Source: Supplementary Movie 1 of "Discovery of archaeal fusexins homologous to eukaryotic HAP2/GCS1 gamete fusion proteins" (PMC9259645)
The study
The authors searched archaeal genomes and metagenomes for proteins related to fusexins, a family of eukaryotic and viral membrane fusion proteins. They studied the structure of one candidate, Fsx1, and put it into mammalian cells to test whether it has any cell-cell fusion activity.

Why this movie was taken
It is the live-imaging part of the activity tests. BHK (baby hamster kidney) cells were transfected with a plasmid encoding Fsx1 (V5-tagged) and nuclear H2B-GFP, together with myristoylated mCherry (myr-mCherry), a membrane-anchored red fluorescent protein. Filming began about 18 h after transfection, after a brief Hoechst stain. The single panel merges the red channel (myr-mCherry, shown in magenta) with the transmitted-light DIC image (grey); GFP and Hoechst are not shown. Spinning disk confocal, 20x objective, one frame every 4 min; the printed clock is hours:minutes and runs from 00:00 to 05:40. No scale bar is visible in the frames supplied.

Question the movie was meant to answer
Over several hours, how do labelled cells expressing Fsx1 behave towards each other: do they stay separate or join, and if anything changes, when and where?

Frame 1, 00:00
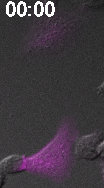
BHK cells are adherent fibroblasts that crawl, touch and normally stay separate, because two lipid bilayers do not merge without a protein to overcome the energy barrier. Known fusexins, such as HAP2 and EFF-1, do this by refolding at the cell surface and drawing opposing membranes together. The experiment asks whether archaeal Fsx1 can do the same. Myr-mCherry sits on the inner leaflet of the plasma membrane, so it should not pass between intact cells. If membranes merge and a pore opens, it can spread into the partner, and two labelled cells would become one continuous body. Labelled cells probably also carry the Fsx1 plasmid, but this channel does not show Fsx1 itself.

At the start, the labelled cells are still apart. A strongly labelled, fan-shaped cell is spread on the substrate, while a flatter, dimmer cell lies well away across open ground; the difference probably reflects uneven plasmid uptake and cell thickness. The bright cell's narrow end abuts an unlabelled cell, and mCherry falls off steeply there, with only a faint haze beyond, perhaps membrane overlap. So contact has not visibly mixed their membranes. With nuclei hidden, fusion during the preceding 18 h cannot be excluded.

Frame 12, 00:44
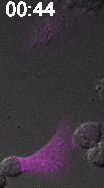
The labelled cells have not joined: the bright fan-shaped cell keeps its footing and the dimmer one stays far off, so any Fsx1 on their surfaces has had no strongly labelled partner to act on. What changes is contact with the neighbours. The unlabelled neighbour at the narrow end becomes rounder, yet mCherry still stops at a sharp border and the haze beyond it has largely gone, which favours membrane overlap over mixing. A membrane-anchored protein typically diffuses across a cell within minutes, so a wide open pore should have blurred that border by now.

On the broad side, the other neighbour shifts and rounds up, and from about 00:16 a small mCherry-rich patch sits against it, clearest at 00:44. This neighbour has carried a very faint mCherry signal from the start, before the patch appeared, so it is probably a weak expresser. The bright cell is probably pushing a thin ruffle or adhesive fold against it, where stacked or upright membrane concentrates the label. A membrane fragment stuck to the neighbour is also possible. The neighbour's body signal does not rise while the patch forms, so this is contact, not demonstrated fusion.

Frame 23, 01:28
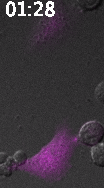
The two labelled cells still have not met, so fusion between them remains untested. The main event is in the unlabelled neighbour at the narrow end: smooth and round at 00:44, by 00:52 it is throwing out blebs, and these keep changing shape and position through 01:28. Blebs form when actomyosin pressure lifts membrane off the cortex. Such prolonged, violent blebbing is probably apoptosis, where caspase-cleaved ROCK1 drives contraction, though other stress could cause it. Some mCherry overlies the cluster, but patchily, and most lobes stay unlabelled. The bright cell's tip is probably lying among the blebs or shedding membrane onto them; an open pore should label the lobes more evenly.

On the broad side, the other neighbour becomes rounder and smoother, and the mCherry patch narrows into a short tether between the cells. This favours an adhesive protrusion over a loose fragment. The neighbour's faint body signal does not clearly rise, so mixing is not evident there either.

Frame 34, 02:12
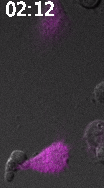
The bright cell lets go of the broad-side neighbour while a thin link toward the second labelled cell appears. The tether to the neighbour lengthens and thins until 01:52. By 02:04 its label ends at the bright cell's corner while a nearly unlabelled strand, probably the neighbour's own retraction fibre, still reaches across. By 02:12 only faint traces remain and the broad edge has pulled in, probably by actomyosin contraction. The cell's mCherry strengthens probably because the same membrane is packed into a smaller, thicker body.

From about 01:32 a very faint mCherry-lined thread rises from the bright cell's concave flank, and by 02:00 to 02:12 it crosses most of the gap to the second labelled cell. Its base slides along the flank by nearly one rounded-cell width, so it is probably a taut membrane tether or nanotube-like process rather than a fibre fixed to the substrate. Whether its far end touches is not resolved.

The neighbour flattens, showing a weak mCherry rim far below the bright cell's level, which argues against wide-open fusion. The blebbing neighbour gathers into fewer, larger lobes, still mostly unlabelled.

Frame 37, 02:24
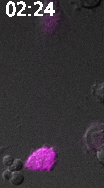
The bright cell now lets go at its narrow end too, drawing in its tail and becoming a compact, thicker body. The tip lies over the blebbing neighbour at 02:12, is already pulled back to its edge by 02:16, and by 02:24 has at most a point contact with the nearest lobe. Actomyosin contraction with loss of adhesions probably drives this, and the stronger mCherry again fits membrane packed into a smaller footprint. Tail retraction, rounding before mitosis or stress could each start it. The very faint thread from its flank toward the second labelled cell persists through the contraction, and a faint strand still runs to the weakly labelled neighbour.

The blebbing neighbour breaks up abruptly by 02:16 into many small lobes, which then settle into about four smooth spheres. These resemble apoptotic bodies but could be large blebs of one connected cell, and no death marker is shown. The spheres carry no visible mCherry once the tip withdraws, so the earlier patchy signal was probably the tip lying over them, not shared membrane.

The second labelled cell pulls its near edge back, so only the thread approaches it; the bodies stay apart and unmixed.

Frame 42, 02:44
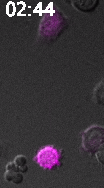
The bright cell finishes detaching and rounds up. Its tail leaves the blebbing neighbour by 02:28, when the last faint strand to the weakly labelled neighbour is also seen, and by 02:36 the body is nearly spherical, with short, changing mCherry-labelled projections that are probably small blebs, ruffles or retraction-fibre stubs. In other cells, partial loss of adhesion alone can trigger actomyosin-driven rounding that resembles mitotic rounding (PMC10165398), so mitosis is only one explanation; the chromosomes are not shown. The faint thread toward the second labelled cell survives the rounding.

The blebbing neighbour's four spheres merge back into a two-lobed body by 02:28, then an oval one, before lobes swell out again from 02:36. They were therefore blebs of one still-connected cell, with a cortex that can contract and retract them. Dying remains likely but unproven, since some cells recover from profound blebbing (PMC10329692).

The weakly labelled neighbour keeps reshaping its mCherry-lined edge. The second labelled cell, which had been pulling its near edge back, advances into the open ground from about 02:36 and shows a clearer outline. A wide gap still separates the bodies, crossed only in part by the visible thread.

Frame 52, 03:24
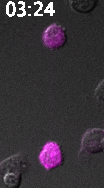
The two labelled cells are now linked by a hair-thin mCherry-lined thread, although their bodies lie about four cell widths apart. The thread spans essentially the whole gap by 02:48 and is still there at 03:24, so this is a first, minimal contact. In other cells such threads can be open tubes or closed protrusions (PMC6997949). Here each cell keeps its own brightness, about twofold different at 03:24, so no wide opening exists.

The second labelled cell gives up its spread shape, pulling in between 02:52 and 02:56 and nearly spherical by 03:04, and its mCherry strengthens as membrane packs into a thicker body. It then shifts toward the bright cell, perhaps under tension in the thread. Mitosis, shared stress or an effect of expression could explain two roundings in succession.

The bright cell stays round until about 03:12, then becomes angular and elongates by 03:24 with no furrow, so this is probably early re-spreading, though anaphase elongation is possible.

The blebbing neighbour contracts into a compact, granular, unlabelled sphere, consistent with dying. From about 02:56 a separate flat cell crawls in beside it; this cell carries a very faint mCherry signal, and another faint thread joins it to the bright cell.

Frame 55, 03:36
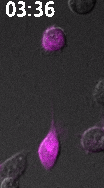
The bright cell is re-spreading along the thread that already joins it to the second labelled cell, which settles the doubt at 03:24: it draws into a single spindle shape with no furrow, so anaphase elongation is now unlikely. One end tapers by 03:28 exactly where the thread enters, and by 03:36 a brighter mCherry-lined process reaches about a cell length along it. Actin polymerisation probably drives this, using the thread as a track; in other cells, retraction fibres guide re-spreading in this way (PMC7614879). A faint membrane veil beside the base at 03:36 is probably a new, thin lamella. The brighter spot inside the body may be perinuclear membrane, such as Golgi or recycling endosomes, or simply the thickest part of the cell.

The second labelled cell stays round and drifts slightly closer. About two cell widths remain beyond the process's clearly labelled part, bridged only by the faint thread. That thread explains the direction better than chance, but attraction by a diffusible cue is not shown. The two cells remain separate bodies of different brightness. The weakly labelled neighbour extends a small lamella at 03:28 and withdraws it, remaining separate.

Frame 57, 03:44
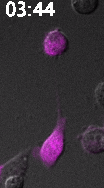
The bright cell keeps spreading along its long axis, and the gap to the second labelled cell narrows from both sides. Its process thickens and creeps along the faint thread, while the base broadens by 03:44 into a thicker mCherry-labelled arm. The veil seen there at 03:36 fades as the arm forms, so this membrane was probably a short-lived lamella, now withdrawn or gathered into the arm. Actin-driven protrusion probably pushes the arm forward, with the thread anchoring it ahead.

A second, faint lobe appears on the opposite flank between 03:40 and 03:44, reaching almost to the tip of the flat cell, where a thin fibre already ran. Its weak label suits a thin lamella, though a bleb is possible. The flat cell's own faint mCherry does not rise, so this touch gives no sign of mixing. A strongly labelled structure now comes into view against the flat cell's far side.

The second labelled cell stays round and drifts slightly closer, with roughly one and a half cell widths beyond the clearly labelled process, crossed by the faint thread. That link has not evened out their brightness. The weakly labelled neighbour swells a small lobe by 03:40, loses it, and forms others elsewhere, consistent with blebbing or ruffling.

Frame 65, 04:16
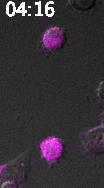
The bright cell abandons its re-spreading and rounds up again, so the arm and process did not give it lasting adhesion. At 03:48 the process is at its longest, its clearly labelled part about one cell width from the second labelled cell, although the faint flank lobe has already shrunk to a stub. By 03:52 process and arm are gone, and the body tightens to a near-sphere with short, changing mCherry-labelled spikes, probably retraction fibres and small folds of excess membrane. Collapse within four minutes suggests actomyosin contraction after the anchors released. Two roundings with a re-spread between and no division make mitosis an unlikely cause of the first; unstable adhesion or stress fits better.

The faint thread between the two cells outlasts the collapse, spanning the gap until about 04:12, then weakening first on the bright cell's side. The second labelled cell, which had been moving closer, slips back by about a quarter of its width, perhaps because tension in the thread eased. Nearly four cell widths now separate the bodies. More than an hour of connection by this thread has not merged them, so it is probably closed or too narrow.

The weakly labelled neighbour extends a thin, mCherry-lined corner without touching the bright cell.

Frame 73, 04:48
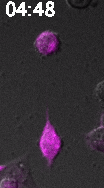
The bright cell loses its thread to the second labelled cell and then starts a second re-spreading. The thread's remnant stays beside the partner until about 04:28 and is undetectable from 04:32 to 04:40, while the bright cell stays round with short, shifting spikes. By 04:44 it stretches into a bipolar spindle, and by 04:48 it has sent a thin mCherry-lined process most of a cell length along the same line, with a shorter taper at the opposite end. Retained polarity or remnants of the old track could set this axis. Such fast extension probably combines actin-driven protrusion with unfolding of stored membrane. No furrow forms, again arguing against mitosis.

The second labelled cell stays round and drifts slightly closer, with about two cell widths beyond the clearly labelled process. The weakly labelled neighbour probes with a faint pointed corner, then withdraws it.

The flat cell near the granular body abuts a strongly labelled, cropped structure. The intensity step between them is sharp, but the flat cell's own mCherry nearly doubles between 04:16 and 04:48, and label also rises over the granular body. Overlap, rising expression or limited membrane mixing could each explain this, and the source lies out of view.

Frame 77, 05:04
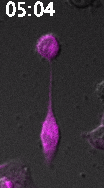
The two labelled cells rebuild their link, now as a far stouter bridge than the earlier thread. The bright cell's mCherry-lined process advances along the old line from 04:52, with a fainter leading part nearly at the partner by 05:00. Its clearly labelled shaft gains most between 05:00 and 05:04, about half a cell width, and now runs unbroken to the round cell. This is probably an actin-based protrusion, drawing on membrane from the narrowing body. The round cell, which has drifted slightly closer, forms a small cone exactly at the junction, suggesting an adhesive grip under tension or a short protrusion of its own.

Contact is not yet fusion: both cells carry mCherry, so a continuous strand could be two membranes touching end to end or one merged tube. The earlier thread lasted over an hour without merging the cells, so contact alone is not enough. Fsx1 could now act across this junction, but both bodies remain distinct. Widening of the bridge or joining of the bodies would be stronger evidence.

The weakly labelled neighbour extends a pointed corner without touching. Beyond the bright cell, mCherry intensifies over the granular body beside the flat cell, perhaps from folded or engulfed membrane; membrane mixing there cannot be judged.

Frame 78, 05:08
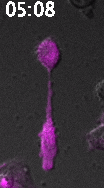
The contact now bears mechanical load: the round cell is drawn into a teardrop pointing down the bridge and moves about a third of its diameter toward the bright cell. The bright cell's body shifts a similar distance the other way, its faint rear taper becoming a blunt, strongly labelled end, so the bodies get no closer. The bright cell is probably towing its loosely attached partner, with actomyosin pulling through the bridge. This strengthens the case for a firm junction rather than a chance touch.

The bridge thickens unevenly, most on the bright cell's side, and stays thinnest at the round cell's neck. Membrane or cytoplasm is probably flowing into it from the bright body, whose flanks also put out small lobes, likely blebs or folds. Fusion could allow such flow onward, but adhesion alone explains the pulling, and the narrow neck shows no wide opening yet.

The weakly labelled neighbour withdraws its pointed corner without making contact.

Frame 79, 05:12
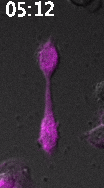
The bridge now shortens and draws both labelled cells together, the reverse of 05:08, when the bodies got no closer. The bright cell moves most: its blunt rear releases and pulls in to a taper by more than half a cell width, leaving a faint mCherry trail that is probably retraction fibres. The partner shifts less and stretches along the same axis, with a point forming at its far end, as expected if residual adhesions resist the pull. Actomyosin contraction and membrane tension probably drive this.

The thin neck at the partner's end widens, and the uneven bridge becomes a smooth, continuous taper joining both bodies. This is the first evidence favouring a merged tube over end-to-end contact, with Fsx1 as the plausible cause. However, tightly adherent membranes under tension could look similar. The bright body is now only about 10 to 15% brighter than its partner, down from about 25% at 05:04. Exchange could do this, but the difference was already shrinking before this contact as the bright cell stretched and thinned, so it is weak evidence.

The weakly labelled neighbour extends its faint corner again but remains separate.

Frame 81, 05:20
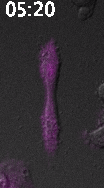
The two labelled cells are now probably merging into one body, as the bridge widens from a narrow tube into a waist nearly half as wide as the bodies. Most of the widening at the partner's neck comes by 05:16, and by 05:20 the bodies grade into the waist with no visible membrane boundary across it. The far ends of the pair hardly move, so the bridge is being filled from the bodies rather than shortened by further towing. Fusion-pore expansion, with membrane and cytoplasm flowing in and cortical tension pulling the neck open, would explain this.

The small remaining difference in mCherry between the bodies disappears by 05:20. This fits mixing but adds little, because most of the evening-out came earlier, partly before the cells touched. The overall dimming is not dilution: signal roughly halves within four minutes in the thick bodies but not in the flat cell, so the focal plane probably shifted toward the substrate. Shape is therefore the better evidence. Fusion is now the better reading, with Fsx1 the likely cause, though this movie has no Fsx1-free control. The weakly labelled neighbour forms a small lobe at its tip but stays separate.

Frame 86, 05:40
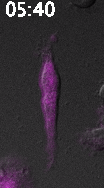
The two labelled cells complete their merger, collapsing from a dumbbell into one spindle-shaped body. Both cell bodies flow inward while the outline grows smooth: the waist is short by 05:28, a notch by 05:32 and only a shallow indentation by 05:40, with no visible boundary across it. Membrane tension and actomyosin contraction probably drive this once an opening has widened. The outer ends stay partly anchored, so the bright cell's end draws out into a long tail and the partner leaves a thin strand with a small mCherry-labelled blob.

MCherry runs continuously through the junction and stays similar in both bodies. Nuclei are not shown here, but the study's companion z-series shows a body with the same outline, including the blob and tail. It holds two nuclei about one cell width apart, one on each side of the former waist, with mCherry unbroken between them. Fusion is therefore strongly supported, with Fsx1 the plausible cause. The smooth bridge formed about 8 minutes after the stout contact at 05:04 and the waist by 16 minutes; coalescence into one spindle took about 36. Exchange of a soluble marker is not shown. The weakly labelled neighbour never joins.

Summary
BHK cells normally stay separate when they touch. A surface fusogen such as Fsx1 could merge their membranes, letting myr-mCherry on the inner leaflet spread between them. At 00:00 two labelled cells lay far apart, and the brighter one touched neighbours without visible mixing. It let go of the broad-side neighbour by 02:12, apart from a faint strand last seen at 02:28, released its narrow end by 02:28 and rounded up by 02:36. The second labelled cell was nearly round by 03:04. A hair-thin mCherry-lined thread grew from the bright cell's flank from about 01:32, linked the two cells from 02:48 to about 04:12, and was lost by 04:32. The bright cell re-spread along it (03:28–03:48), collapsed by 03:52, then re-spread from 04:44 along the same line. Its process made a stout contact with the second cell at 05:04. The junction bore load at 05:08, drew the pair together at 05:12, and broadened into a waist by 05:20. By 05:40 the bodies had collapsed into one spindle, as expected if an opening expanded and membrane and cytoplasm flowed through it.

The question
Largely answered. The labelled cells stay separate bodies for about five hours, even while a thin thread joins them for over 80 minutes, then join soon after a stouter contact. Contact at 05:04, a smooth taper at 05:12, a widened waist at 05:20 and a single spindle at 05:40 show the sequence, at the junction made by the bright cell's process. The companion z-series of a body with the same outline shows two nuclei in one continuous mCherry-labelled cell, so fusion is strongly supported. The pore's opening is not resolved, and no soluble marker is followed. MCherry levels are weak evidence, because both cells carried it beforehand and their difference was shrinking before the stout contact. One pair without an Fsx1-free control makes Fsx1 a plausible cause, not a proven one.

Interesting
First, the merger starts at a process that pulls on its partner, along a line marked earlier by the thin thread. The thread probably guided the process, and protrusion or tension may help fusexin-bearing membranes meet or widen a pore. In worm embryos, inhibiting WASP–Arp2/3-dependent actin polymerisation delays fusion by the related fusexin EFF-1 (PMC5612239). The order of events is clear, but a causal role here is a guess. Cutting the thread, or inhibiting Arp2/3, formins or myosin II while counting fusions per contact, would test it.

Second, contact was not always enough. The thread did not merge the cells, and contacts with two unlabelled or weakly labelled neighbours, some lasting over an hour, gave no evident mixing. Fsx1 may need a wide enough junction, a threshold level, or presence on both membranes, as EFF-1 does (PMC8784728). Confidence is low, because Fsx1 levels are unknown and one neighbour was probably dying. A separate, faintly labelled flat cell did become severalfold brighter beside a strongly labelled structure, and mixing there cannot be excluded. Mixing Fsx1-positive cells with differently labelled Fsx1-negative cells, and staining surface V5, would test this.

Third, both labelled cells rounded up, and the bright one did so twice without dividing. Expression or imaging stress may weaken adhesion; an unlabelled neighbour also blebbed, so a general stress is plausible. Confidence is low to moderate. Comparing rounding and caspase activity with myr-mCherry-only cells, at different light doses, would separate these causes.

